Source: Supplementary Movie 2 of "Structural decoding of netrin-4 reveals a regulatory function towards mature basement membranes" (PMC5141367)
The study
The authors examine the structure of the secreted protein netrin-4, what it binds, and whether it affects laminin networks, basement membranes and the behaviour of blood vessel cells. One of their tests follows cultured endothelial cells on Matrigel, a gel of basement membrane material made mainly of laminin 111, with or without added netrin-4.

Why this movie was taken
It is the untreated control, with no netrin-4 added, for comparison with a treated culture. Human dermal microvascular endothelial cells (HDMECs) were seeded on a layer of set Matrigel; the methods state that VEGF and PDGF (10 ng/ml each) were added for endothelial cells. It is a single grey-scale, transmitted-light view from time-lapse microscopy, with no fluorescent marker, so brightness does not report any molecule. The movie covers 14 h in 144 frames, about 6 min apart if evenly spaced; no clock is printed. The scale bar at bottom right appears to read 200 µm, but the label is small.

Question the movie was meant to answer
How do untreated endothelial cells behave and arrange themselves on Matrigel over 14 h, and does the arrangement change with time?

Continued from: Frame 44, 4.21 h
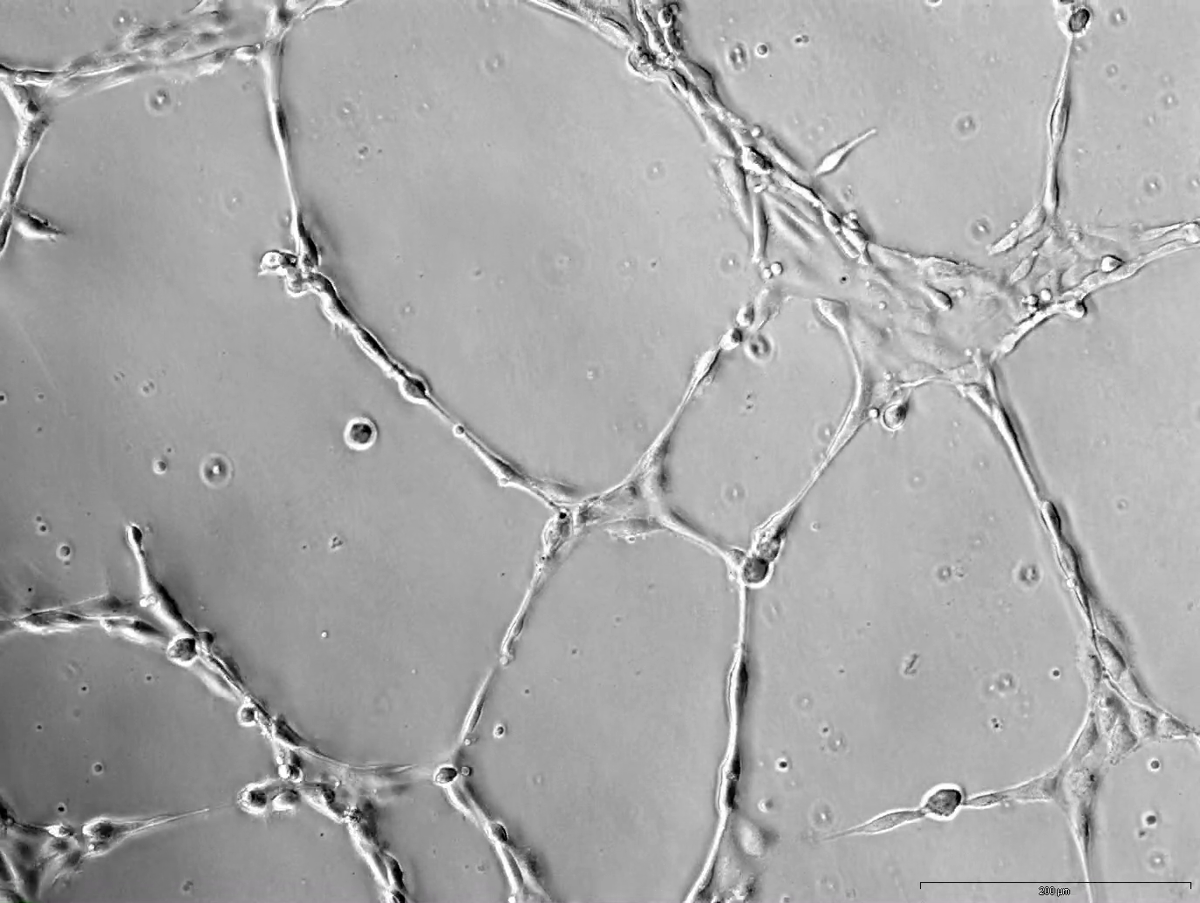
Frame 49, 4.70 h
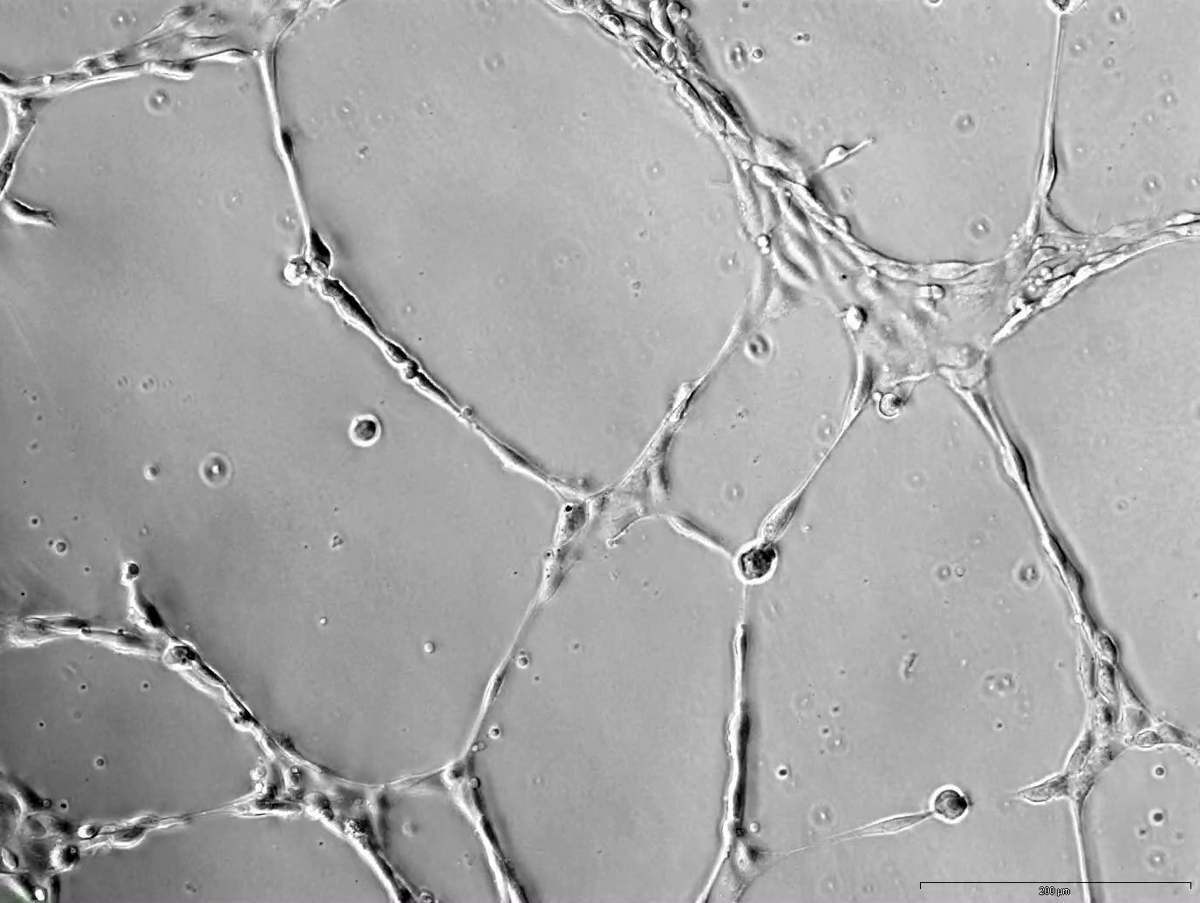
The endothelial cells are swapping anchors rather than simply losing links. The lower-right strand sends a fine thread leftward to the foot of the vertical cord, while its bead-like cell, already round by about 4.4 h, loses the right-hand cluster at about 4.6 h. The lower-left break I reported was brief: its thread regains the neighbouring cluster by about 4.3 h and thickens into a cord as cells condense there. Breaks therefore appear repairable while cells on either side keep probing or gripping the gel.

At the central junction, the lower edge of its flat film detaches on one side and recoils into a small hook, leaving the upper rim to carry the link. The failed upward chain shortens by about 30 µm more, and its tip cell balls up.

On the diagonal cord, a spindle already lying against the bead rounds up beside it, so the two make a pair at 4.5 h that stretches again by 4.7 h. Two cells were there beforehand, so temporary contraction explains this better than division. The Y-junction's round cell has not divided or spread, making mitosis less likely there. Below it, the cord has thinned to a thread.

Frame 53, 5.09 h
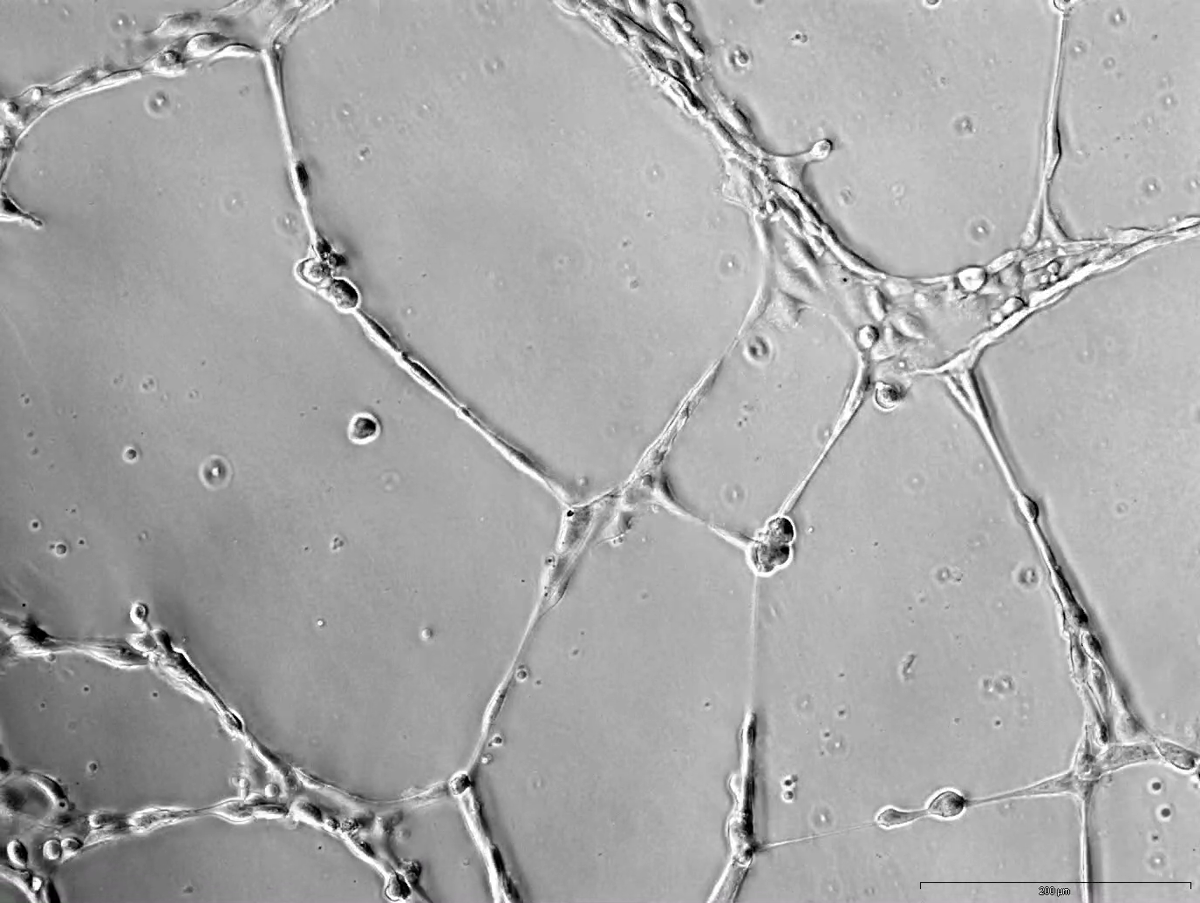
The endothelial cells are pulling their bodies out of the spans and into junctions, leaving fine threads to hold the connections. At the Y-junction, the spindle on the upper arm slides into the round cell and balls up by about 4.9 h. The resulting knot has three lobes by 5 h; a division within it, blebbing or an extra cell could explain the third. Below it, cells in the vertical cord draw about 65 µm downward, yet a thread roughly 100 µm long still spans the gap. Such threads are probably stretched cell processes or retraction fibres still gripping the gel.

The lower-right strand regains its right anchor by 4.8 h, when the cluster's process meets the rounded bead. Its left-hand spindle then shortens and swells at its tip, though the thread to the vertical cord remains.

The diagonal cord gains another rounded cell at its upper knot, while the failed chain retreats about 35 µm further. Widespread rounding fits contraction or weakening adhesion; death remains possible.

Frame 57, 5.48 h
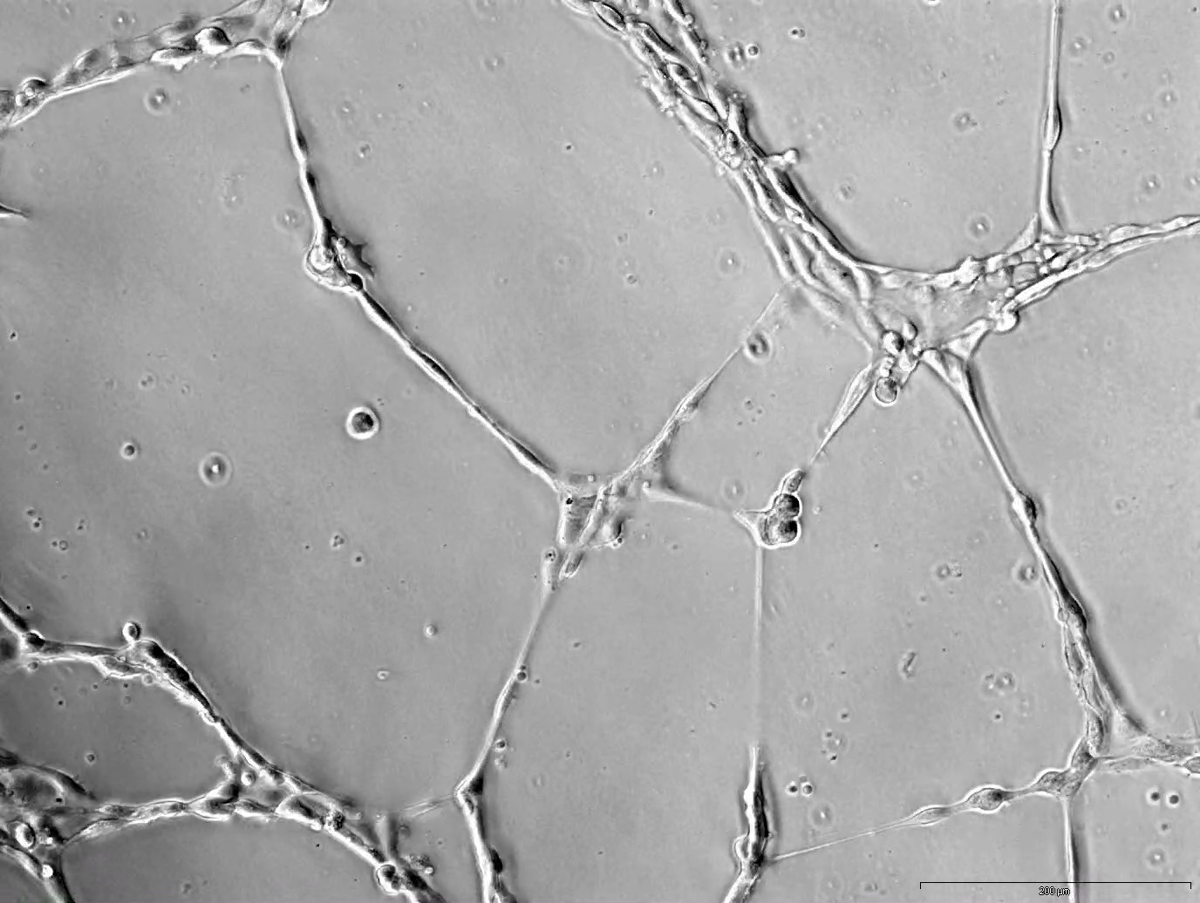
The endothelial cells are still drawing themselves toward the thickest parts of the network, and the former sheet is turning into a bundle. Its flat flap and a short side process are pulled in, leaving separate cords around a small remaining flat area. As the flap withdraws, the sheet's broad link to the central junction narrows to a thread.

The Y-junction knot shifts about 15–20 µm toward the sheet while cells below retreat by about 25–30 µm. The thread between them stretches from roughly 100 to 150 µm without breaking, so it still carries tension or remains stuck to the gel. The knot's sheet-side arm all but parts near 5.4 h as its cell draws toward the sheet, then a thin strand restores it, and the third arm also thins. At lower right, the beaded cells move about 30 µm toward the right-hand cluster, yet their leftward thread holds. The lower-left link has weakened again, and the failed chain retreats more slowly.

Rounded cells in the diagonal cord's upper knot are partly flattening back into it, so at least some rounding is reversible, which favours contraction over death there.

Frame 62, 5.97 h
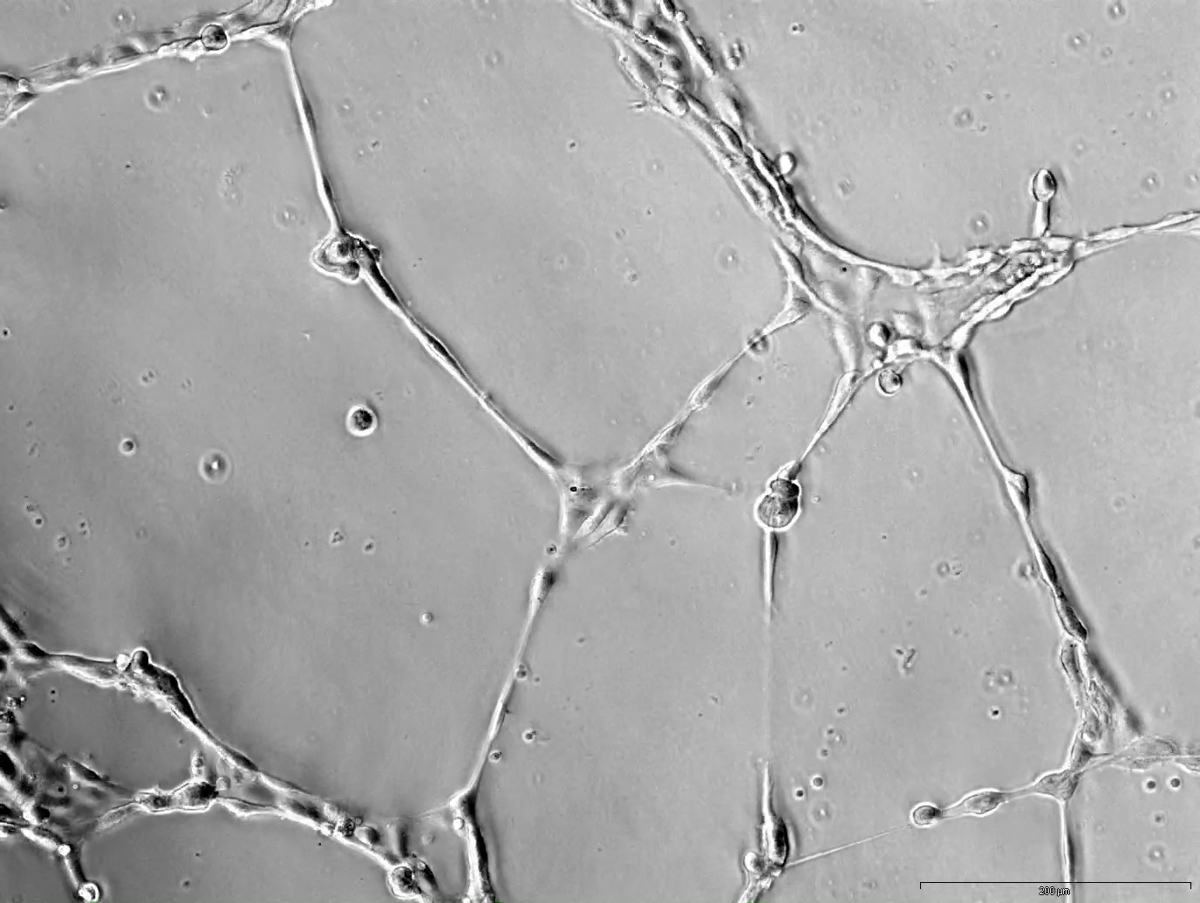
The endothelial cells are now losing whole spans under tension and reinforcing a few of those that remain. The vertical cord rising from the sheet's right end is intact at 5.78 h but gone by 5.87 h, leaving a stub with a balled-up cell at its tip that shortens further. At least about 110 µm of cord clears within one frame interval, so it was probably stretched and barely held to the gel along its length, unlike the lower-right strand earlier.

The Y-junction knot loses its third arm by 5.58 h, leaving the central junction with a blunt process. In the same interval a spindle about 50–60 µm long appears below the knot along the lower thread, so the cell that anchored the arm has probably swung onto it; beyond its tip the thread fades to a faint trace and may have let go. The knot then compacts, while its sheet-side arm thickens. The central junction's thread to the sheet also becomes a cord with a broad foot, so thinning there was reversible, probably through cells moving back along it.

At lower right, the strand's end cell rounds up and its thread barely reaches it, if at all.

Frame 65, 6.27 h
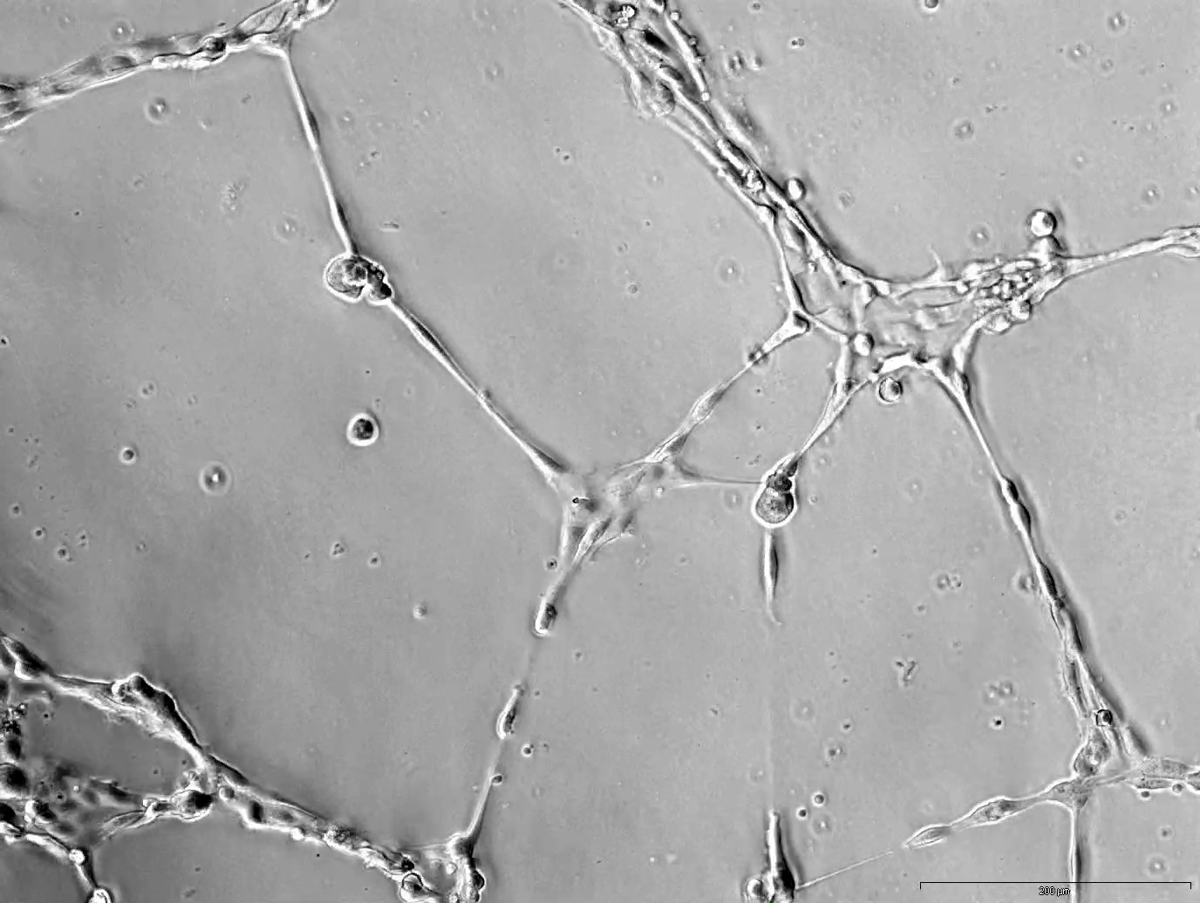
The endothelial cells are redirecting the network's support: two vertical links are failing while two others are regained. Below the central junction, one cell rounds against the junction's lower foot by about 6.2 h and another bunches into a bead nearer the triangular junction, leaving a gap of roughly 40 µm with at most a faint thread. Below the Y-junction knot, only a trace now links the hanging spindle to its lower anchor, which withdraws about 30 µm while the spindle's tip becomes ragged; the thread has probably parted, leaving residue on the gel.

The central junction meanwhile extends its blunt process back to the knot by 6.07 h, restoring the lost third arm. At lower right, the rounded end cell stretches again toward its thread, so that rounding was reversible contraction rather than death.

The diagonal cord's knot now rounds up again, reversing the flattening I noted. The sheet opens gaps between its strands, and the stub above its right end retracts further.

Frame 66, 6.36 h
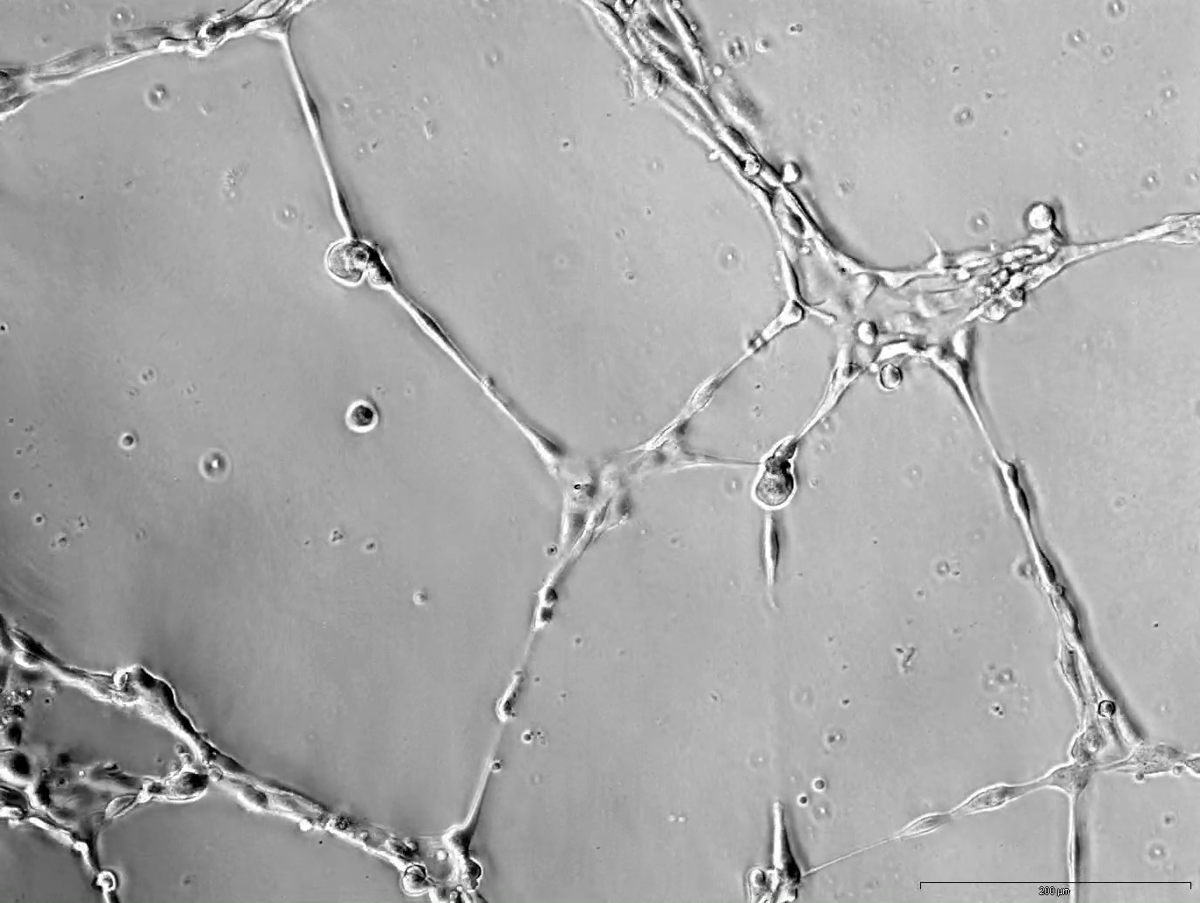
The endothelial cells are repairing the link between the central and triangular junctions, so the failure I described there was only a temporary weakening. Instead of staying rounded at the junction's foot, the upper cell lengthens along the cord axis, and a thin but continuous strand now spans the gap to the bead below within about 6 minutes. Such a quick return suggests that a fine process or retraction fibre never let go of the gel and guided the cell back out, though a fresh protrusion is also possible.

At lower right, the end cell also draws out to a finer tip, now clearly continuous with its thread. In the diagonal cord's knot, the smaller cell stretches back into the cord while its larger neighbour stays round. In contrast, the strand below the Y-junction knot still ends in a ragged tip and has not reconnected.

The lower-left cords hardly change; gel debris shifts with them, so their apparent movement is not migration.

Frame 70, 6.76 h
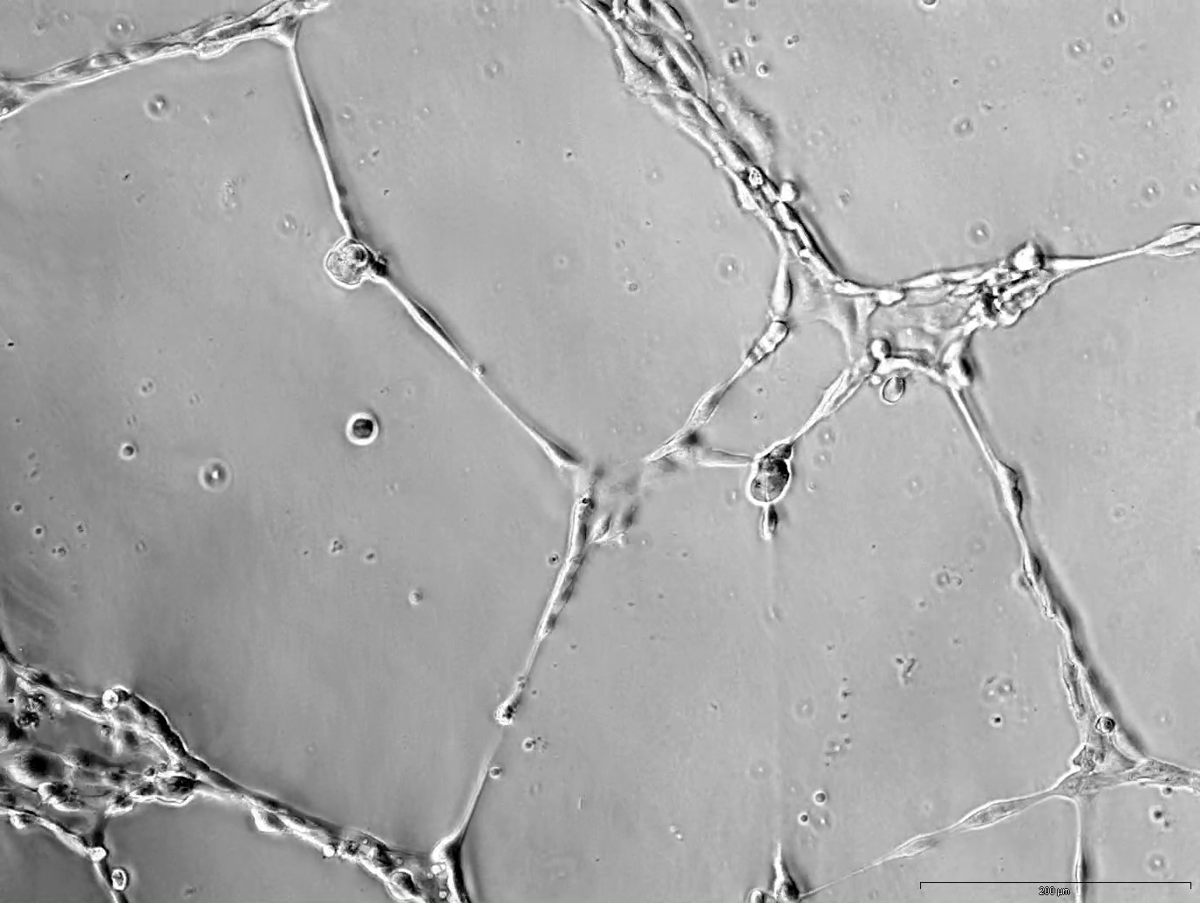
The endothelial cells are now committing to a through-line and clearing failed links. At the Y-junction, the spindle hanging below the knot is pulled in by about 50 µm, mostly within the first 6 minutes, leaving a stub and a faint track. The opposite anchor also shortens, so the strand has parted. Such rapid recoil suggests stored tension and little remaining grip on the gel, though active contraction could contribute.

The repaired link below the central junction holds, becoming a smooth cord in line with the diagonal one. In contrast, the sheet-side arm tapers to a tip, with only faint, flattened material bridging to that line, so the junction may be splitting.

The sheet smooths its upper rim and draws a round cell about 20 µm into its right end by 6.56 h. At lower left, the upper cord and the cells below it close together, narrowing a small mesh, probably through contraction. The diagonal cord's knot stays rounded.

